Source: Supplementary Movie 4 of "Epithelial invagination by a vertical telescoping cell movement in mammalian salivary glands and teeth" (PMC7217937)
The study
The authors ask how the epithelium of mouse embryonic salivary glands and teeth first bends inwards, using fixed tissue, 3D cell shape analysis, live imaging of explants and inhibitors.

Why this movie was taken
It films a flat region of epithelium outside the salivary gland placode (the thickened patch that will invaginate), for comparison with movies of the placode itself. The tissue is a live mandible explant from an mT/mG mouse embryo (about E11.25 according to the methods) carrying a tamoxifen-inducible Cre, so that a mosaic of cells expresses membrane GFP. The movie is greyscale; the signal is presumably membrane GFP, but the channel is not stated. No inhibitor is mentioned. It is a single-panel side view (XZ digital slice) from a confocal stack; the apical surface is presumably the upper edge of the tissue, with dark space above. There are 12 frames, 30 min apart, about 5.5 h in all. No clock or scale bar is visible, and the scale is not stated.

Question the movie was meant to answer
What do the apical ends of epithelial cells outside the placode do over time, and how does this compare with cells in the placode?

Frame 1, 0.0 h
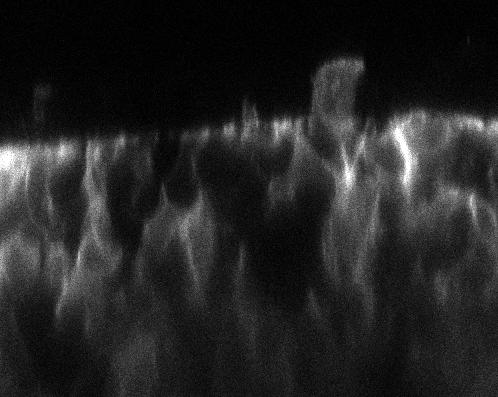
Single labelled cells are standing in a flat oral epithelium outside the placode, where most neighbours are unlabelled and therefore dark. The broad, blunt column above the bright line is probably one whole epithelial cell. Its membrane signal peaks at its top and again at its foot on the line, then falls, as expected of a cell closed there. In the placode movies of the same study, whole epithelial cells are columns of this kind, footed on what appears to be the base of the epithelium. The line is then probably the boundary with the mesenchyme, and the apical surface lies level with the column's cap. A smaller, fainter column stands farther along, with a slim spike between them.

Below the line, tall labelled cells send tapering processes upward. They reach more than two column heights deep, so they are probably mesenchymal cells.

The boundary slopes gently and has no pit. The large cell's cap is wider than its shaft, overhanging on one side by about a fifth of the shaft's width, which is the opposite of an apically constricted wedge. At the salivary placode's edge, cells are reported to move vertically with apical protrusions pointing to its centre (PMC9742543). Whether these caps move or point anywhere is what to watch.

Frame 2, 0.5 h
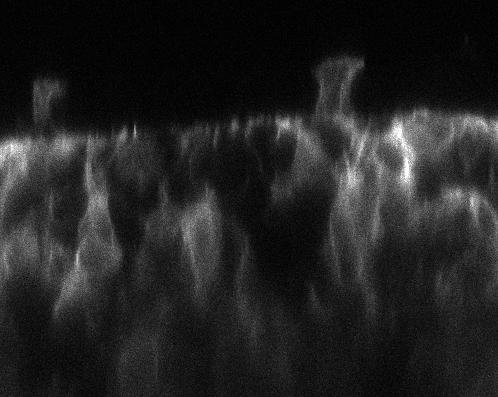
The large epithelial cell keeps its full height and its wide cap while its shaft narrows by about 15%, so its sides are changing without any constriction of its apical end. Its two lateral membranes now show as separate lines where the first frame showed a filled column, and a section nearer the middle of the cell could produce the same change. The smaller cell is brighter and wider at an unchanged height, probably because more of it lies in the slice. Its cap now has a lip on the same side as the larger cell's. The slim spike between them has gone, having retracted or left the section.

The boundary beneath them stays unbent. Below it, one tall cell, probably mesenchymal, still sends a thin process up to the boundary, but the central one now ends bluntly well short of it, and the faint thread above it has gone. Such cells can extend and withdraw processes, but one this thin could also sit outside a single slice. Nothing here suggests that cells are shortening or narrowing together.

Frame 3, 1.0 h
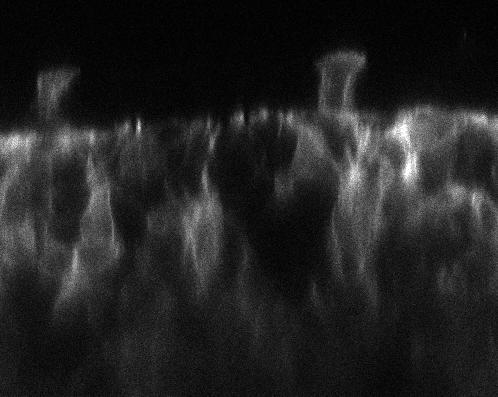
The two epithelial cells hold their height and place while the tissue under them rises, so their apical ends are quiet and the upward movement is probably drift. The large cell's cap and the boundary rise by nearly the same amount, and the cap still overhangs one side of the shaft by about a quarter of the shaft's width. The smaller cell now opens into a funnel on a tapering shaft, flaring mainly toward that same side. With only two cells in one plane, the match could be chance.

In the probable mesenchyme below, the central cell now shows a thread-like process running up to the boundary, where it ended bluntly half an hour earlier. It may have extended a process toward the basement membrane, or that process may have come into the slice. A neighbour's process has become fainter near its top. The boundary stays unbent, so neither change is linked to folding of the epithelium.

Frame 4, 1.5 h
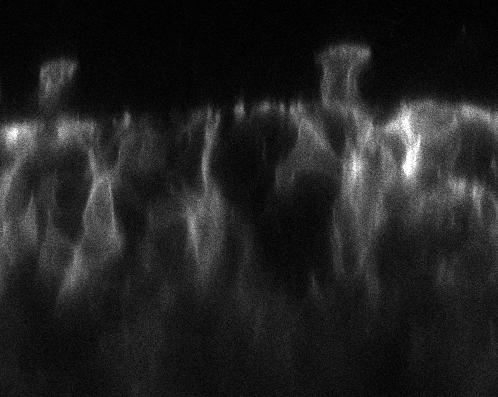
The epithelial cells remain quiet while the cells beneath them change the processes that reach toward the epithelium. The large epithelial cell keeps its height, broad cap and one-sided lip. The smaller cell's top is thicker and blockier, but it still flares to the same side. Both rise roughly with the boundary, as expected of drift rather than growth, and neither narrows at its apical end.

The clearest change below is in the tall cell whose process had faded. Its body now tapers to a waist, above which two membrane lines diverge toward the boundary. This probable mesenchymal cell may be forking around a neighbour, or one arm may be another labelled cell's membrane entering the slice. The central cell keeps its long process, which is now thicker and continuous up to the boundary. It probably contacts the underside of the epithelium there, although the basement membrane itself is not labelled.

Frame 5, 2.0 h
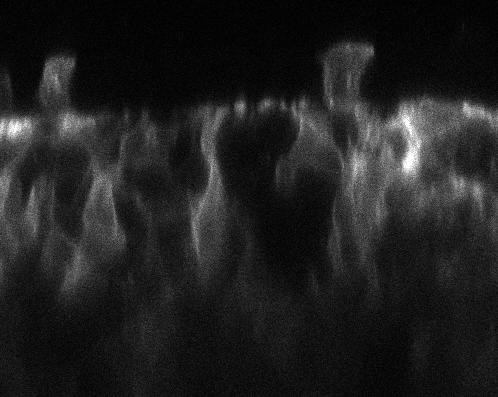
The central cell of the probable mesenchyme is widening its contact zone beneath the epithelium. Its thread-like process is now a thicker column that opens into a small funnel at the boundary and is more continuous with the body below. Cytoplasm may have moved up into the process, or a broader part of the cell may have entered the slice. The neighbouring forked cell keeps its waist, but the arms above it are fainter, so the origin of the fork is unresolved.

Above the boundary, the large epithelial cell is essentially unchanged after two hours, with the same height, the same wide cap and a lip on the same side. The smaller cell is brighter and broader toward its foot, making it a more even column without a change in apical width. A faint third column has appeared at the edge of the field, probably another labelled epithelial cell entering the section. The boundary beneath all three remains unbent, so cell changes on either side of it are not drawing the epithelium inward.

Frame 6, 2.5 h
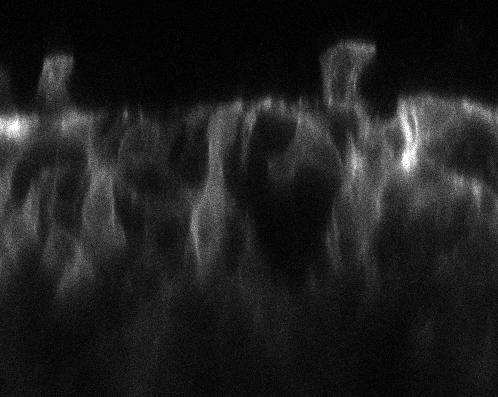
The central cell below the epithelium is still broadening where it meets the boundary, probably by spreading a process along the epithelium's underside. The process is now a thick column, and its end has widened by about half again since 2.0 h. Widening in successive frames would fit real spreading, but the cell moving steadily through the slice would look the same. Beside it, a short labelled process now hangs from the boundary into a dark region, either part of this cell or the edge of another.

Above the boundary, the large epithelial cell keeps its height and wide cap. Its lip, on the same side as before, now overhangs by about two fifths of the shaft's width, a small lengthening. The smaller cell keeps its height and apical width but has become fainter near its foot, as might happen when a column is cut obliquely. Its cap is offset to the same side as the larger cell's, only slightly. The epithelium is not bending, and neither cell is constricting its apex.

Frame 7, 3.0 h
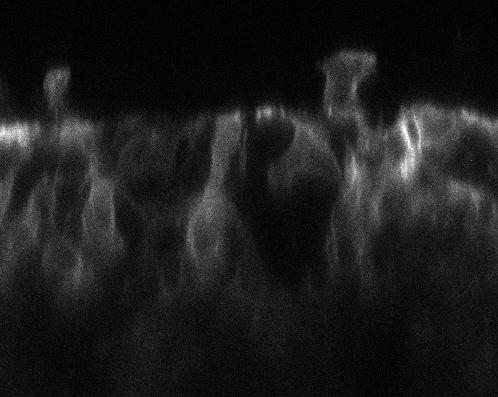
The tissue has sunk slightly as a whole, by about a seventh of the large epithelial cell's height, and the epithelium has not bent. Both epithelial cells and the boundary move down together, which fits drift rather than invagination. The large cell keeps its shaft, and its cap is now wider than the shaft on both sides, though still mainly on one. The smaller cell has narrowed into a knob on a thin stalk and is dimmer. It could be thinning above its foot, but partial exit from the slice would look similar.

Below the boundary, the central cell has stopped broadening its process and has become flask-shaped, with a rounder body that may hold its nucleus. A dark gap now separates the straight-sided end of its process from the neighbouring bright membrane. The short hanging process beside it has thinned to a fine line but persists, so part of the earlier spread may have belonged to another cell.

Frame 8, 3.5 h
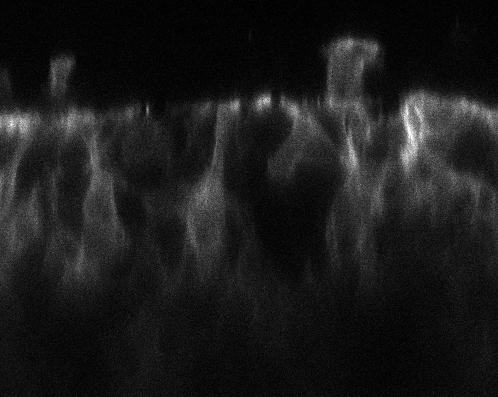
The central cell below the epithelium has reversed its broadening: its process has lost over a third of its width but still meets the boundary, while its body stays wide. Contents may have moved back into the body, the process may be withdrawing, or the slice may now cut its edge. Its earlier spread under the epithelium was therefore not lasting.

The epithelial cells change little by comparison. The large one keeps its wide cap and one-sided lip, and its foot is closed by a bright membrane at the boundary. Two labelled membranes converge below that foot. They more probably belong to cells beneath the epithelium, meeting or passing under it, than to a downward continuation of the column. The smaller cell has lost its pinched knob and is a short column again, so its foot was probably not being cut off. It is dimmer at nearly the same height, which suggests that it is gradually leaving the slice. Everything rises together and the boundary stays unbent.

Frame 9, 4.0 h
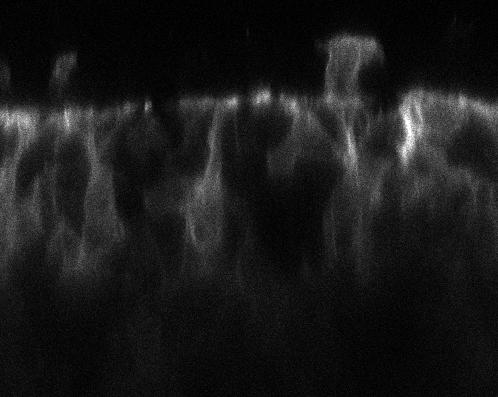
The large epithelial cell has extended its apical lip a little further over its neighbours, while the epithelium holds its shape. The lip now droops to about a third of the way down the cell and overhangs by over half the shaft's width, its longest so far, on the side it has favoured since the start. The shaft stays upright with two distinct lateral membranes, and the cap remains far wider than the shaft, so this is slow spreading of the apical end rather than constriction or travel. The smaller cell tilts to the same side and keeps its height as it dims. The directions agree, but two cells in one plane cannot establish a tissue-wide direction.

Below the boundary, the central cell keeps a thin process that tapers up to the epithelium, narrower again than half an hour ago. A rounded outline low in its body may surround the nucleus. Of the two membranes below the large cell's foot, one has faded, while the other remains bright.

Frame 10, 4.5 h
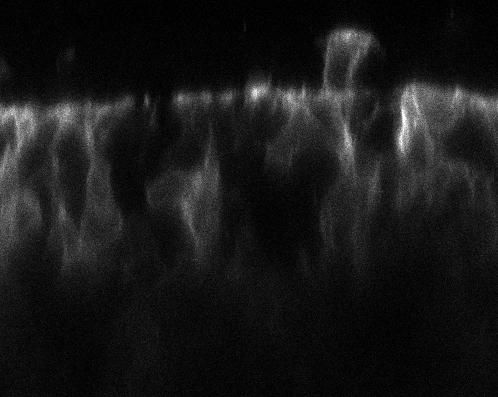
The central cell below the epithelium may be losing contact with the boundary: its process now tapers to a point short of it, where at 4.0 h it was continuous. The cell could be withdrawing the process, but one this thin could also have left the slice. The neighbouring tall cell still reaches the boundary. The central cell's lower end has become pointed and its rounded outline has gone, weakening the reading of a nucleus there. A lobe beside its body has brightened, perhaps an adjoining cell.

The smaller epithelial cell has nearly vanished, but its faint tip is at the same height above the boundary as before, which favours exit from the slice over retraction. The large cell stands firm with a more compact cap. Its lip droops less, yet still overhangs the same side by about half the shaft's width. Beside it, a patch of the boundary has brightened and bulges slightly into the epithelial layer, perhaps membrane of another labelled cell entering the section. The boundary has risen without bending.

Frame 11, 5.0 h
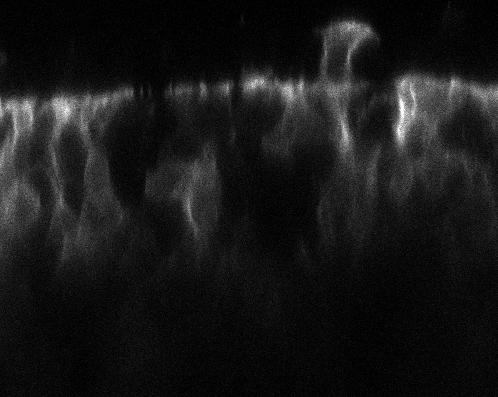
The central cell below the epithelium now ends bluntly well short of the boundary, with a lobe beside it. It looked much the same at 0.5 h, before its process appeared. The cell may have extended and withdrawn a process, but the return to the earlier picture also fits tissue moving through the slice. Its body has risen with the boundary, so vertical drift alone does not explain the gap. The neighbouring tall cell still reaches the boundary.

The large epithelial cell remains upright at the same height. Its lip has lengthened again and overhangs by about three quarters of the shaft's width, on the same side throughout, so a slow one-sided extension is more likely than random flicker. The cap is still wider than the shaft. The smaller cell has gone from the section, and its steady height while fading makes exit more likely than retraction.

Below the boundary near the large cell, a lateral membrane that was long and slanting is short and bowed beside a stable bright contact, perhaps a border being reshaped. The tissue has risen together without bending.

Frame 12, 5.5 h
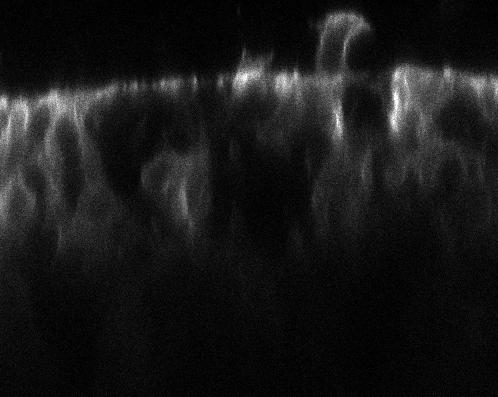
The epithelium ends the recording unbent, with its labelled cells much where they began. The boundary has risen less at the far end than near the large epithelial cell in this interval, which brings its gentle slope back close to that at the start, without a pit. The large cell still stands upright, its cap hooking over the same side by about two thirds of the shaft's width.

Fine spikes now stand on the bright boundary patch beside it, reaching about a third of the large cell's height into the epithelial layer, where a slim spike stood at 0.0 h. They may be thin protrusions or the foot of another labelled epithelial cell entering the slice. Below the boundary, the central cell's body still stops short, but a faint strand runs up from one shoulder, so it may keep a thin process. The lobe beside it is better outlined, perhaps an adjoining cell. The membrane below the large cell's foot is shorter and more upright.

Over 5.5 h the followed epithelial cell neither constricts its apex nor changes height or place among its neighbours. Its only lasting change is a small, slow extension of one apical lip.

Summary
The flat oral epithelium stayed unbent for 5.5 h, and its labelled cells were largely quiescent. Each column above the bright line is probably one whole epithelial cell among unlabelled neighbours, closed at a foot on the line and ending apically in a cap. The line is then the epithelium's boundary with the mesenchyme, and the tall labelled cells below it are probably mesenchymal. The boundary rose by about three quarters of the large cell's height, with a brief sinking at 3.0 h, but ended with nearly its original gentle slope. Its cells rose with it, which suggests drift.

The large epithelial cell kept its height within several per cent and kept a cap wider than its shaft. Its lip stayed on one side and lengthened from about a quarter of the shaft's width in the first 2 h to about two thirds or more by 5.0–5.5 h. The smaller cell brightened until 2.0 h, then faded at nearly constant height and had gone by 5.0 h, probably by leaving the slice.

Below the boundary, one cell's process appeared as a thread at 1.0 h, widened until 2.5–3.0 h, thinned by 4.0 h and no longer reached the boundary by 4.5 h.

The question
Outside the placode, the apical ends of these epithelial cells persist as blunt caps with little movement and no constriction. The large cell's cap shows this best: it remains wider than its shaft from 0.0 to 5.5 h, on an upright column, while one lip slowly extends. The smaller cell's flare, clearest at 1.0–1.5 h, faces the same side, but two cells in one plane cannot show a tissue-wide direction.

In the study's placode side view, two marked epithelial cells instead keep tapered apical tips pointing into the pit. Measured tips reach about 0.3–0.6 of cell height beyond the shaft, against about 0.15 rising to 0.4 here. The ranges overlap late, so blunt shape and lack of an inward target separate them better than reach alone. A review describes cells at the placode's edge migrating vertically with such centripetal protrusions (PMC9742543); this movie does not test that cause.

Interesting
1. The large cell's lip always overhangs the same side and slowly lengthens on a flat sheet. It may be a weak version of the placode's protrusions, or a change in how the slice cuts the cap. I am confident of the side but less of the growth. Full 3D tracking with an actin label would separate these.

2. The process below the epithelium widens and thins nearly in step with the smaller cell's brightening and fading. Both could reflect tissue passing through the slice, or the process could really extend and withdraw. My confidence in real withdrawal is low. Realigned 3D stacks with a basement membrane label would test it.

3. A bright contact below the boundary near the large cell survives all 5.5 h, and resolves into two membrane lines from 2.5 h. It may join two labelled mesenchymal cells, perhaps sisters. I am confident that it persists but am guessing about its cause. Epithelial and mesenchymal markers with multicolour clonal labelling could test this.

